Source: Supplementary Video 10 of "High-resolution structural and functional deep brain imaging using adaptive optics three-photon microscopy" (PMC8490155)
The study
The authors build a three-photon microscope (1,300 nm excitation) with adaptive optics (AO), in which a deformable mirror corrects optical aberrations, and with scanning gated by the heartbeat. They use it to image neurons and astrocytes deep in the brains of living mice.

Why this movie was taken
It is one of three recordings (Videos 8-10) of astrocytes made with and without AO. Mice were lightly anaesthetised with isoflurane and imaged through a cranial window over visual cortex. Astrocytes express the calcium sensor GCaMP6f from a viral vector (gfaABC1D promoter); signal rises with calcium. Colour is pseudocolour for intensity (black/blue low, green to yellow/white high). There is a single panel. Printed labels give time in seconds (0.00 to 361.35 s over 100 frames, about 3.65 s apart if evenly spaced), the AO state (on or off) and depth (767 µm). The order of AO states was chosen randomly between recordings. The caption is only a file name; no scale bar is visible and individual structures are not labelled.

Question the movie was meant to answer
How do astrocyte calcium signals recorded at this depth compare between the AO on and AO off conditions?

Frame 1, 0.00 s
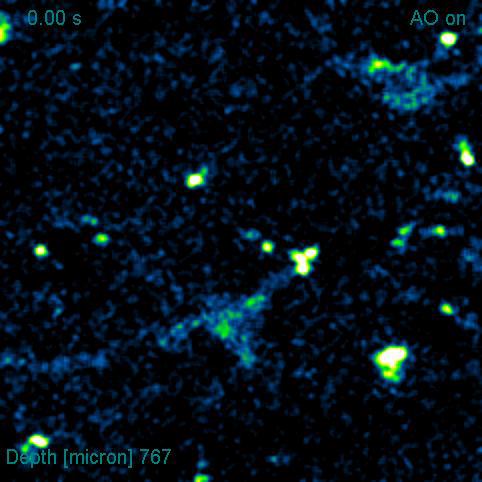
Astrocytes deep in the visual cortex, at 767 µm and probably in layer 6, are being watched through GCaMP6f, which brightens when cytosolic calcium rises. In other work, astrocytes tile the tissue with branched arbors that contact synapses and end as endfeet on vessels. Their calcium signals last seconds to tens of seconds: large somatic rises come mostly from IP3-receptor release from the endoplasmic reticulum, often driven by noradrenaline, while smaller local events occur in the processes. Isoflurane damps this activity, so sparse events would be expected here. The experiment asks how much of this signalling can be resolved at such depth with aberrations corrected, as they are now, or uncorrected.

At the start, two cells appear to be at modest sensor signal. One, below centre, has an angular body giving off tapering branches, one of them running toward a bright cluster; the other, near the upper right, has a broad, mottled body with a brighter patch on one side. Their fine arbors are barely above background. The compact, saturated spots scattered between them could be calcium-rich processes, strongly expressing fragments or autofluorescent lipofuscin. A single frame cannot separate resting calcium from expression level; spots that never fluctuate would favour autofluorescence.

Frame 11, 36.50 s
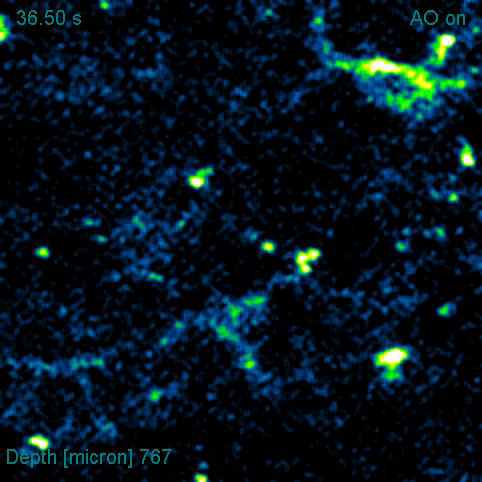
The upper-right astrocyte has fired a large calcium transient. Its GCaMP6f signal stayed at its modest level for about 29 s, then rose steeply within the next 7 s, through the body and into branches that were barely visible before. One of these reaches the bright spot above the cell. Neighbouring spots did not brighten, so a focus shift or a change in excitation is an unlikely cause. The speed and cell-wide reach fit IP3-driven release from the endoplasmic reticulum, probably amplified by calcium itself, but the sampling cannot show whether body or branches led.

This was not isolated. At 29.2 s a hazy patch left of centre lit up within one sampling step, without a clear cell body; it is probably fine processes of another astrocyte, and it persists more diffusely. At 32.85 s the astrocyte below centre brightened, most clearly along its lower branch, just before the upper-right cell peaked, and faint signal between the cells also rose by 36.5 s. Three sites responding within about 7 s suggest a shared neuromodulatory drive with staggered responses, although coincidence is possible. The brightest compact spots hold nearly steady, which favours autofluorescence or static, strongly expressing material over active calcium signalling.

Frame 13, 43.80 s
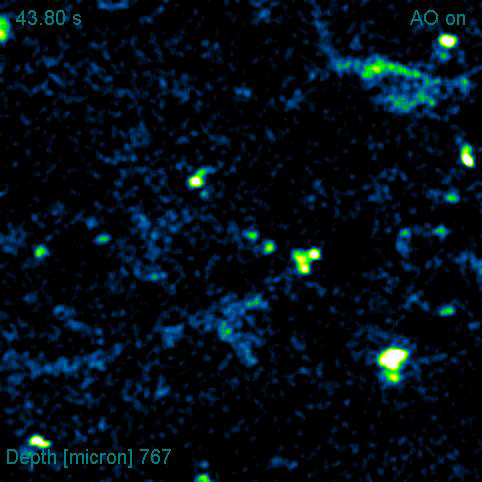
The upper-right astrocyte is now clearing its calcium load. GCaMP6f signal has already begun to fall by 40 s and drops further by 43.8 s, although the upper edge of the body stays brightest. GCaMP6f releases calcium faster than this, so the decline probably follows calcium itself: IP3 receptors close as IP3 falls or high calcium inhibits them, while SERCA pumps refill the endoplasmic reticulum and membrane pumps export the rest.

The branch toward the bright spot thins first and is nearly lost, while the body still glows. Thin processes, with more membrane per volume, may clear calcium sooner, but their weaker signal would also vanish first. The spot itself stays bright, so it does not follow the transient. The dimmer centre of the body probably marks the nucleus.

The astrocyte below centre also dims, losing its link to the cluster. That could reflect a shared fall in drive, but the change is small and a slight focus shift could contribute.

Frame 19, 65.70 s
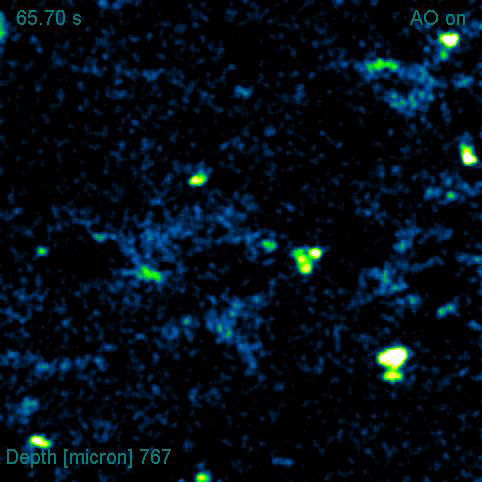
Activity has shifted from the upper-right astrocyte to the fine arbor left of centre. The upper-right cell finished most of its recovery by about 47-51 s, then flickered around a modest level. Its upper edge remains brightest, as at the start, so that patch probably reflects resting calcium, sensor level or thicker cytoplasm more than leftover transient.

The hazy arbor stayed weak until about 55 s, strengthened by 58-62 s, and at 65.7 s shows a distinct GCaMP6f focus on its lower side. This build-up looks like local calcium release in processes, perhaps joining into a larger response, though a body just out of focus could also contribute. A smaller spot below and to its left appeared by 58 s and was gone by 65.7 s, as a brief microdomain event might be.

Processes at right also brighten modestly. The astrocyte below centre only fluctuates, and the brightest compact spots hold, which argues against a field-wide drive or a general gain in signal.

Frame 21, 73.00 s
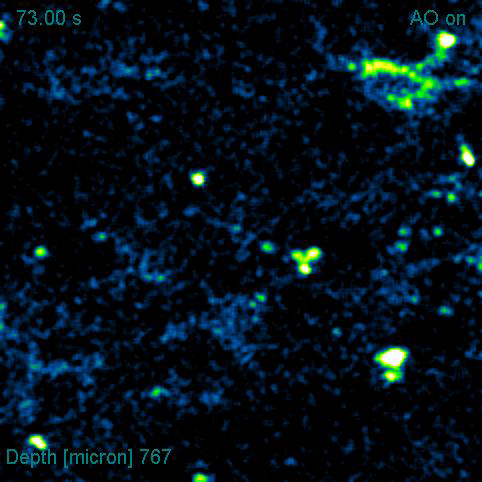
The upper-right astrocyte is entering a second calcium transient, about 36 s after the first, so its quiet spell was a pause between events. By 69.35 s, GCaMP6f has brightened along the upper edge and right side of the body. By 73 s, the rim is stronger and the branch toward the bright spot is continuous again, with a side branch also brighter. Here the body seems to lead that branch, although a thin process would cross the detection limit later. The repeat probably means that the endoplasmic reticulum has refilled and IP3 receptors have recovered enough to release calcium again, with renewed or persistent IP3. The dim centre persists, consistent with a nucleus.

The arbor left of centre does the opposite: its haze and focus fade over the same 7 s, so its build-up did not become a large cell-wide response. These opposite changes favour local control over a shared drive. The compact spots stay bright, though slight changes in their shapes leave room for a small focus shift.

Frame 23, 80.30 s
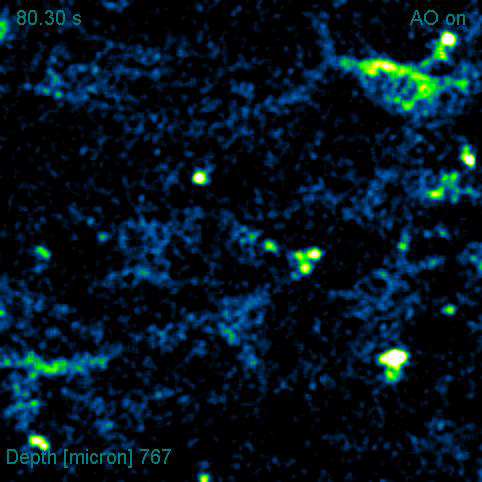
A long process at the lower left is now becoming active, and fine processes across much of the field brighten with it. The process was faint at 73 s, patchily brighter by 76.65 s, and by 80.3 s shows a nearly continuous GCaMP6f rise along its length and in fine branches below it. The patches filling in suggest calcium release at several sites joining up, but no travelling front is resolved. Since the opening frames a faint strand has run from it toward the left-hand branch of the astrocyte below centre, so it may be a long branch of that cell. An overlapping branch of another astrocyte, or an endfoot along an unlabelled vessel, remains possible.

The upper-right astrocyte holds its second transient as a plateau: the body is little brighter, while signal extends into its left-hand branch. Continued IP3-driven release probably balances calcium removal.

Processes at the right brighten mainly after 76.65 s, and the haze left of centre partly returns. The faint signal between the cells also rises, nearly doubling in places away from any lit body. This near-synchronous rise weakens my earlier case for purely local control; a common drive that recruits many fine processes, with each cell responding at its own time, is likely. The compact spots do not brighten, which argues against a general gain in signal.

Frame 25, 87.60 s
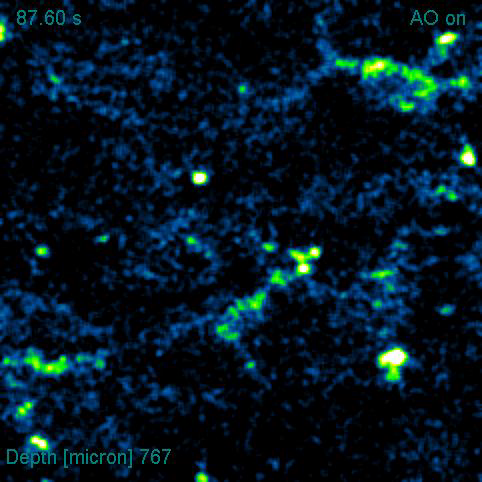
The astrocyte below centre, which has so far shown only one weak rise, has begun a stronger calcium transient. At 83.95 s its body was still dim. By 87.6 s GCaMP6f has risen steeply along the upper side of the body and in the branch to the bright cluster, while the opposite branches stay faint. The response is therefore polarised, perhaps because release started in or near that branch, but frames 3.65 s apart cannot show where it began. The cluster was already bright and brightens only slightly, so it is not evidently the trigger.

The upper-right astrocyte is easing off its plateau: its body has dimmed since 80.3 s and the branch to the bright spot weakens, while its left-hand branches hold, so compartments clear calcium at different times. The lower-left process stays active.

Two astrocytes, the lower-left process and many fine processes between them have now risen within about 20 s. This supports a common drive with staggered responses; gap-junction or ATP-mediated spread is possible, but no wave crosses between the cells.

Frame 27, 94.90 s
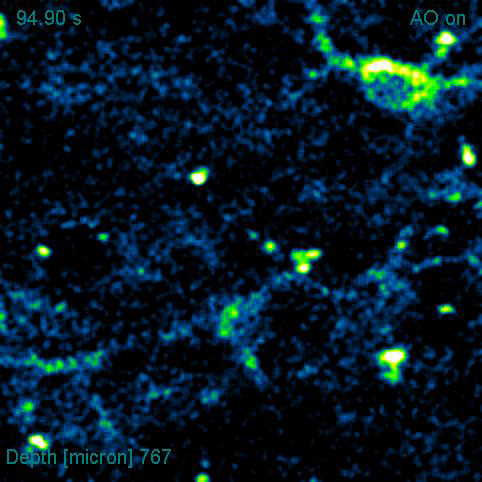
The upper-right astrocyte is surging again before its second transient has fully cleared. GCaMP6f strengthens along the upper edge of the body by 91.25 s, then rises steeply through the right side and lower rim by 94.9 s, leaving the centre dimmer as a nucleus would. The upper-left branch rises at 91.25 s together with the body, so the sampling cannot show which compartment led. Renewed release on an incompletely cleared background suggests that IP3 production persists.

The astrocyte below centre instead loses about half of its new signal in the branch toward the cluster by 91.25 s. By 94.9 s, the left side of its body and the opposite branch have brightened, so activity moves between compartments rather than filling the cell. Sequential local release is likely, though a small focus shift could contribute.

The lower-left process dims, then partly recovers. Compact spots hold, arguing against a general gain in signal.

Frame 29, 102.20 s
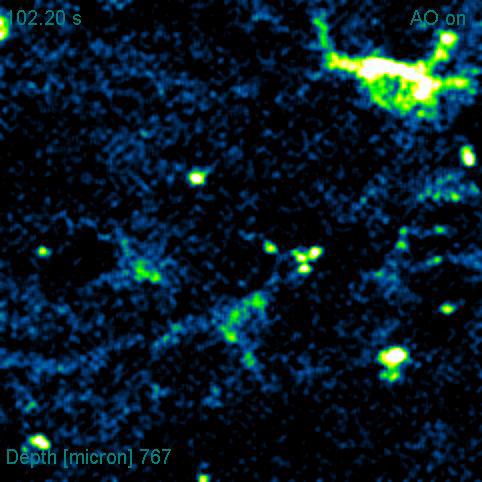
The upper-right astrocyte's renewed surge has become a strong cell-wide calcium response. GCaMP6f climbs through 98.55 s and saturates along the upper edge and right side of the body by 102.2 s, while the left, right and upper branches all strengthen. Release, probably sustained by IP3 and calcium feedback, is outpacing removal; saturation hides the true peak.

The astrocyte below centre reaches its brightest state so far at 98.55 s, with body, left branch and lower branch lit together, then eases by 102.2 s. The branch toward the cluster stays weak, so this response is again uneven. The lower-left process fades meanwhile, and faint signal nearly bridges it to the left-hand branch. If they are one cell, activity may have moved along that arbor toward the body, but the left branch and body rose in the same frame, so no direction is resolved.

The arbor left of centre reactivates as a band at 98.55 s, then a focus with fine processes around it, close to where it lit at 29.2 and 65.7 s. That recurrence suggests a favoured release site, beside a dark profile that could be a vessel or an unlabelled cell body.

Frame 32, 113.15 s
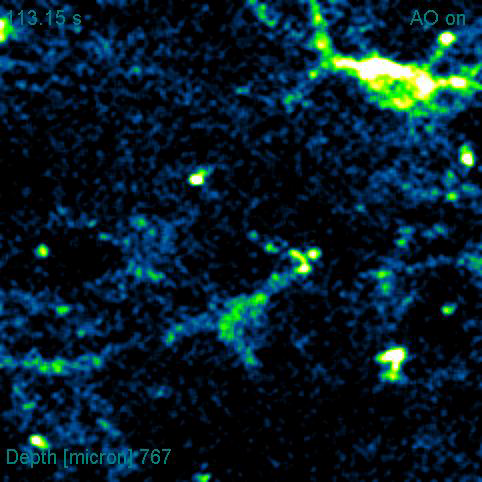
The upper-right astrocyte is sustaining its calcium response for over 10 s and recruiting more of its arbor. The upper edge of the body stays saturated, while GCaMP6f strengthens in the upper-left and right branches, and a fine side branch, traceable by 105.85 s, extends down and left. Continued IP3-driven release probably balances pump removal, with calcium spreading or being released anew in the processes. The branch to the bright spot thins again, so each branch sets its own balance of release and clearance.

The astrocyte below centre, patchy until 109.5 s, now lights its body and the branch toward the cluster together, with its left and lower branches still visible. The body is no brighter than at 98.55 s, but this is the widest reach of its signal so far.

The lower-left process re-brightens at its far end by 105.85 s, then most strongly midway along by 113.15 s. That shift toward the body could be spread or successive local release. Because the process reactivated while the body was already active, traffic along this arbor, if it is one cell, is not simply one-way.

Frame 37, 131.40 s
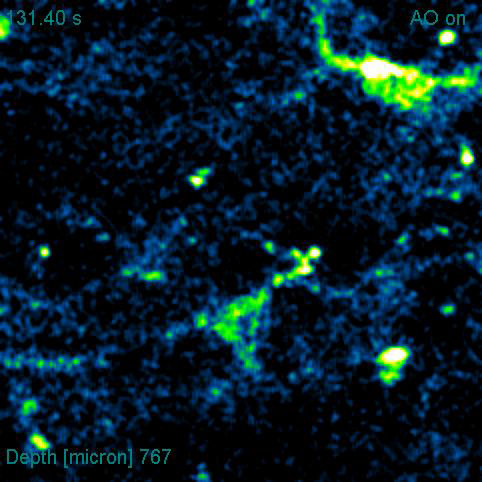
The astrocyte below centre gives its strongest response so far, just after the lower-left process peaks. The process is brightest at 116.8 s and then fades; the body peaks at 120.45 s, with the branch toward the cluster already bright at 116.8 s. The body stays high until 124.1 s, dips at 127.75 s and recovers by 131.4 s, when the branch toward the cluster brightens again. At 127.75 s a faint, almost continuous strand joins the process to the left-hand branch, which strengthens the case for one cell, though overlapping processes are not excluded. Body and branch share much of the rise, so the small lag is only weak evidence for spread.

The upper-right astrocyte is slowly coming off its long calcium response, now about 30 s old. The saturated zone retreats along the upper edge of the body and the right side dims, while the upper-left branch remains bright. The branch to the bright spot is largely lost by about 124 s. Such gradual, uneven decay suggests that calcium release is waning against steady pump removal rather than stopping abruptly.

The arbor left of centre rekindles, strongest at 124.1 s, near its earlier sites. This repetition supports a favoured release site, although fixed thicker processes could also make signal recur there.

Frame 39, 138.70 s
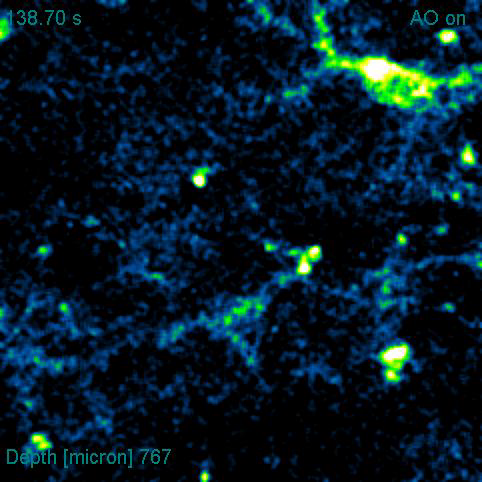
The astrocyte below centre is letting its calcium fall, most of it within one sampling step. By 135.05 s GCaMP6f drops across the body and in the branch toward the cluster, while the cluster itself stays bright. Removal by SERCA and membrane pumps now probably outpaces release. By 138.7 s the left-hand branch has recovered a little although the body has not, so that branch is again partly independent. A faint strand beyond it once more reaches toward the lower-left process, modestly supporting a single cell.

The upper-right astrocyte declines only very slowly: its upper edge stays saturated over a shrinking area, the right branch weakens, and the left side branch holds. Residual IP3-driven release probably still nearly balances clearance, so this is a slow decay rather than a fixed plateau.

The arbor left of centre loses its focus by 135.05 s, while thin processes at the right become more traceable. The lower-left process turns from a line into patches with signal around them; local microdomain activity or a slight focus shift could explain that.

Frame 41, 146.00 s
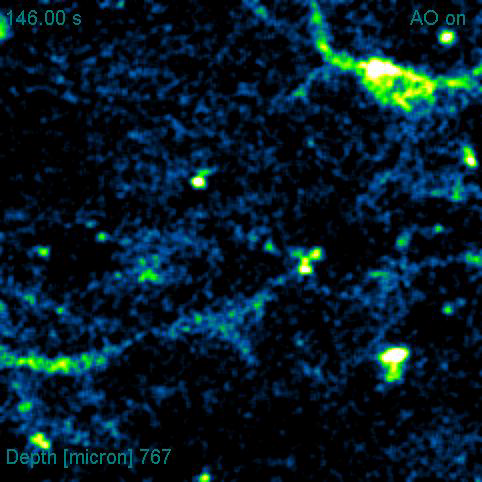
The lower-left process has entered its third main calcium episode, about 30 s after its peak at 116.8 s. GCaMP6f brightens first along the far and middle stretches by 142.35 s, then fills a thick, nearly continuous band by 146 s that reaches further toward the astrocyte below centre. This order suggests release recruited toward the body, though no front is resolved.

A thin strand again bridges to that cell's left-hand branch, yet its body keeps dimming. If they are one cell, the process generates its own release, probably through local IP3 receptors, without igniting the body. The band narrows toward that body instead of tapering away from it, which fits an endfoot on a thin stalk or a branch of another astrocyte outside the field.

The arbor left of centre rekindles by 142.35 s at its favoured site, then partly contracts to a smaller focus within persisting haze. The upper-right astrocyte holds its plateau, its upper edge still saturated.

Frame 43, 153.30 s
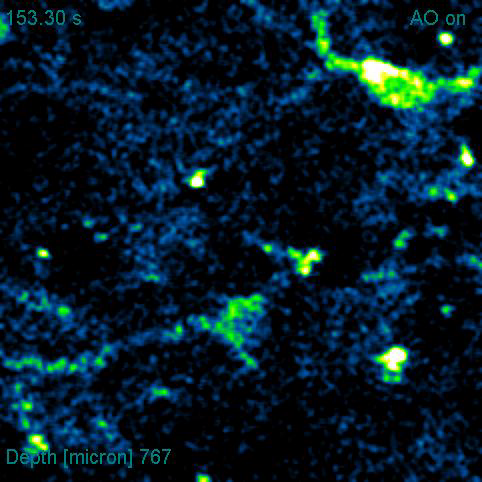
The astrocyte below centre is starting a new calcium rise as the lower-left process winds down. By 149.65 s that process has lost much of its GCaMP6f signal, while the left side of the body and its lower branch begin to brighten. By 153.3 s the body has filled in, the lower branch stands out, and the strand to the process is broader and more traceable. I said the process stayed active without igniting the body; the body may simply have followed several seconds later. This order fits calcium or IP3 spreading along one arbor and recruiting somatic release. However, the strand dimmed at 149.65 s and no front crossed it, so separate responses to a shared drive remain possible. The branch toward the cluster stays weak this time, unlike at 87.6 s, so entry through that branch is not required.

The arbor left of centre fades again. The upper-right astrocyte keeps its plateau, though its left side branch dims. Compact spots change shape slightly, so a small focus shift may contribute.

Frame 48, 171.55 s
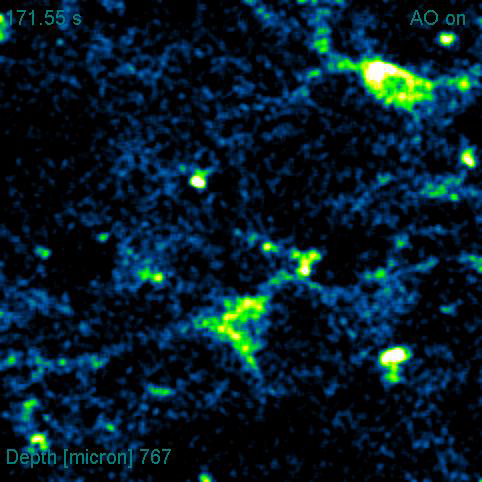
The lower-left process has fired its strongest calcium episode, and the astrocyte below centre follows with its strongest response so far. The process filled brightly with GCaMP6f signal within one sampling step at 164.25 s and had largely lost it by 171.55 s. The strand joining it to the left-hand branch lit in the same frame, more clearly than at any earlier time, which makes a single arbor likely, although two touching processes are not excluded. By 171.55 s the body, lower branch and branch toward the cluster had brightened, about 7 s after the process peaked.

This order fits calcium or IP3 spreading along the arbor and recruiting somatic release; in other cortical astrocytes, sensory-evoked calcium also rises in the arborization before the soma (PMC11649242). The sequence is not clean, however. After dimming at 156.95 s the body had already recovered by 160.6 s, before the process fired, so the process may have boosted an active soma rather than started it.

The arbor left of centre rekindles at its favoured site by 167.9 s. The upper-right astrocyte keeps its saturated upper edge, while its upper-left and right branches weaken, again showing compartment-specific balances of release and clearance. Some compact spots dim or change shape at 171.55 s, so a small focus shift may exaggerate the final changes.

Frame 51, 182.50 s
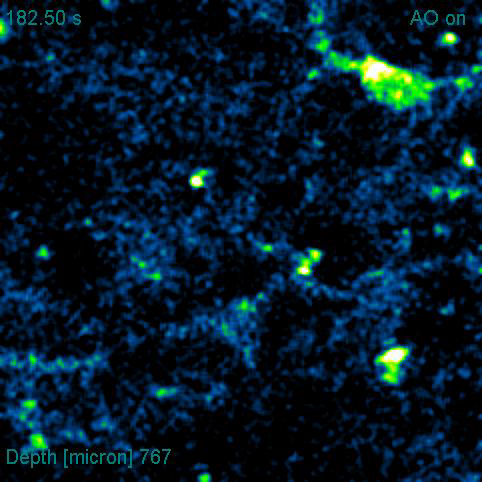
The astrocyte below centre is clearing its strongest response, this time in stages over about 11 s rather than within one sampling step as at 135 s. GCaMP6f falls across the body at 175.2 s and 178.85 s, leaving only a faint outline by 182.5 s. The branch toward the cluster lags: it is still bright at 175.2 s, then fades. Release was probably tapering off while SERCA and membrane pumps kept removing calcium, with the branch briefly sustained by its own release. The lower-left process recovers only modestly, to a thin line, and the body does not follow within this interval.

The upper-right astrocyte restores its upper-left branch by 175.2 s, then its body loses some of its brightest signal by 182.5 s, though the upper edge stays saturated. The left-of-centre arbor dims after its focus spreads at 178.85 s.

The dim centre of the upper-right body is less distinct now and the cluster loses an arm, so a small focus shift may exaggerate the last step, but the staged decay began earlier.

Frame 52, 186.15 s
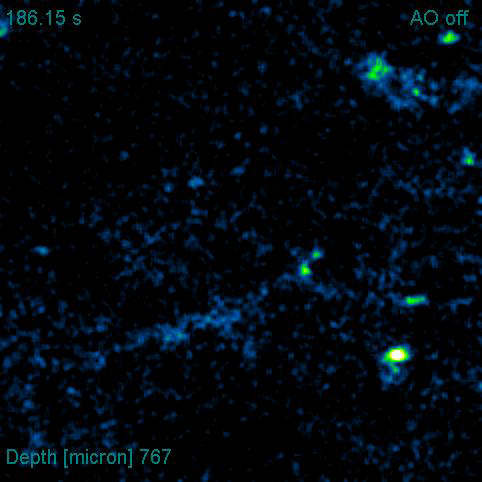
The astrocytes have probably not suddenly lost their calcium: aberration correction has just been switched off, and three-photon excitation falls roughly with the cube of focal intensity. The upper-right astrocyte drops from saturation to a weak, patchy outline and its upper-left branch vanishes, but the compact spots that stayed bright through its earlier transients dim as well. That shared loss points to optics, although some real decline in the cell, already easing at 182.5 s, could be hidden within it. Calcium levels can no longer be compared directly across the switch.

The astrocyte below centre is the exception. Its left-hand branch forms a broader, more continuous GCaMP6f band than before, despite the weaker excitation. This probably reflects renewed calcium release there, but a distorted focus may also sample a slightly different depth, as a new compact spot to the right of this cell suggests. The lower-left process and the arbor left of centre are nearly lost, so their apparent silence is not evidence of inactivity.

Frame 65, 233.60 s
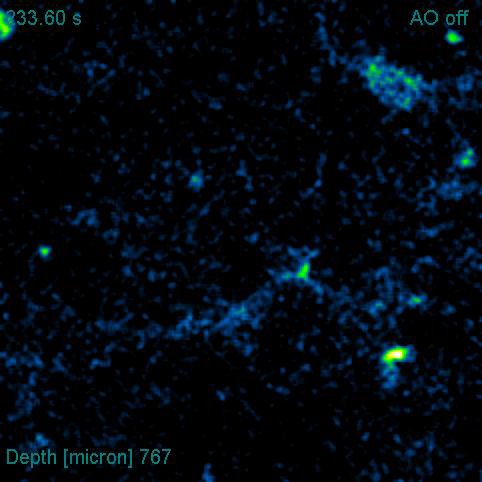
The astrocyte below centre fires at least two more calcium transients, showing that larger events remain detectable without aberration correction. The first rises at 200.75 s through the body, left-hand branch and the branch to the cluster, and is mostly gone by 204.4 s. The upper-right astrocyte does not brighten with it, so a general gain is unlikely.

At 208.05 s the lower-left process lights along its length, with a focus near the cell, and the strand to the left-hand branch lights too, so process and cell form one nearly continuous line. The process fades by 215.35 s, apart from a brief focus at its far end at 211.7 s, as the body and the branch to the cluster brighten in a weaker second response. This repeats the process-then-body order, whereas the first transient followed only faint process activity, so that order is not a fixed rule.

The cluster brightens with the first transient, then keeps a small star of arms. It may therefore be a calcium-responsive branch point; treating it as static was too simple.

The upper-right body becomes slightly better filled by 219 s and its upper-left branch is traceable again by about 230 s, perhaps through modest renewed release. Because some compact spots strengthen while others fade, slow focal drift could also contribute.

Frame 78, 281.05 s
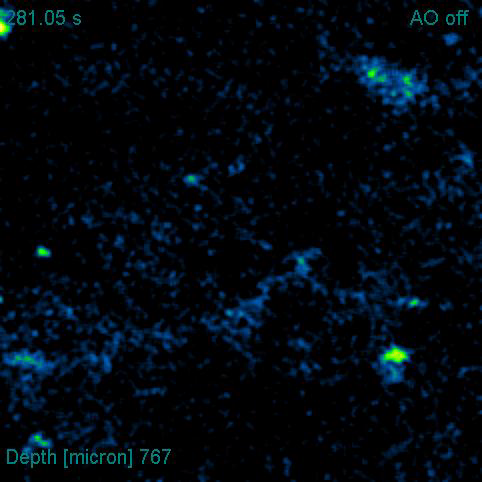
The astrocyte below centre keeps producing modest calcium responses without aberration correction. Its GCaMP6f signal peaks at 237.25 s in the body, left branch, lower branch and the branch toward the cluster, and largely falls by 248.2 s. A weaker response peaks at 251.85 s and lingers at 255.5 s in the body, the lower branch and the branch toward the cluster. The cluster then brightens at 266.45 s while the body is weak; a small rise in the body follows at 270.1 s and is gone by 273.75 s. This supports a calcium-responsive branch point with its own release and clearance, rather than one tied to the soma.

The lower-left process brightens at 240.9 s, one sampling step after the body peaked, and again at 277-281 s when the body is only weakly active. Their coupling is therefore loose, can run in either order, or is partly driven in common.

The arbor left of centre shows a brief focus within haze at 255.5 s, so larger local events there remain detectable.

The upper-right astrocyte stays near its modest level, its upper-left branch fading late. Nearby compact spots also dim, so focal drift may contribute to that loss.

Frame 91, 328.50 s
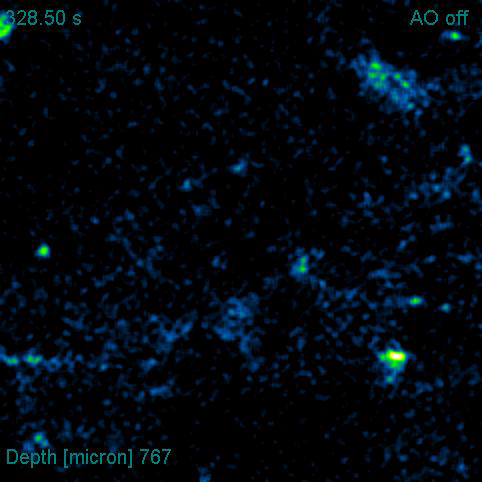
The astrocyte below centre fires its largest calcium transient since correction was switched off, and this one begins on the side facing the cluster. GCaMP6f is weak in the body at 288.35 s. At 292 s the cluster, the branch to it and the adjoining edge of the body are lit as one line; by 295.65 s the body has filled. The transient is gone by about 303 s, so release was brief and SERCA and membrane pumps probably cleared it quickly. This order suggests release entering the body from the cluster branch, with calcium-induced amplification there. The upper-right astrocyte stays near its modest level and the brightest compact spot holds, so a general gain in signal is unlikely.

The lower-left process is active from about 277 to 288 s and fades as the body lights. That resembles the earlier process-then-body order, but the strand between them is dark at 295.65 s, so a relay from that side is not needed here. The process recovers by 313.9-321.2 s with a faint strand toward the cell, yet the body only partly refills by 328.5 s. Local process activity may favour a somatic response without guaranteeing one.

The cluster brightens again at 321.2 s while the body is weak, supporting semi-independent release there. The arbor left of centre briefly shows a faint curved band at 303-306.6 s, beside the dark profile noted earlier.

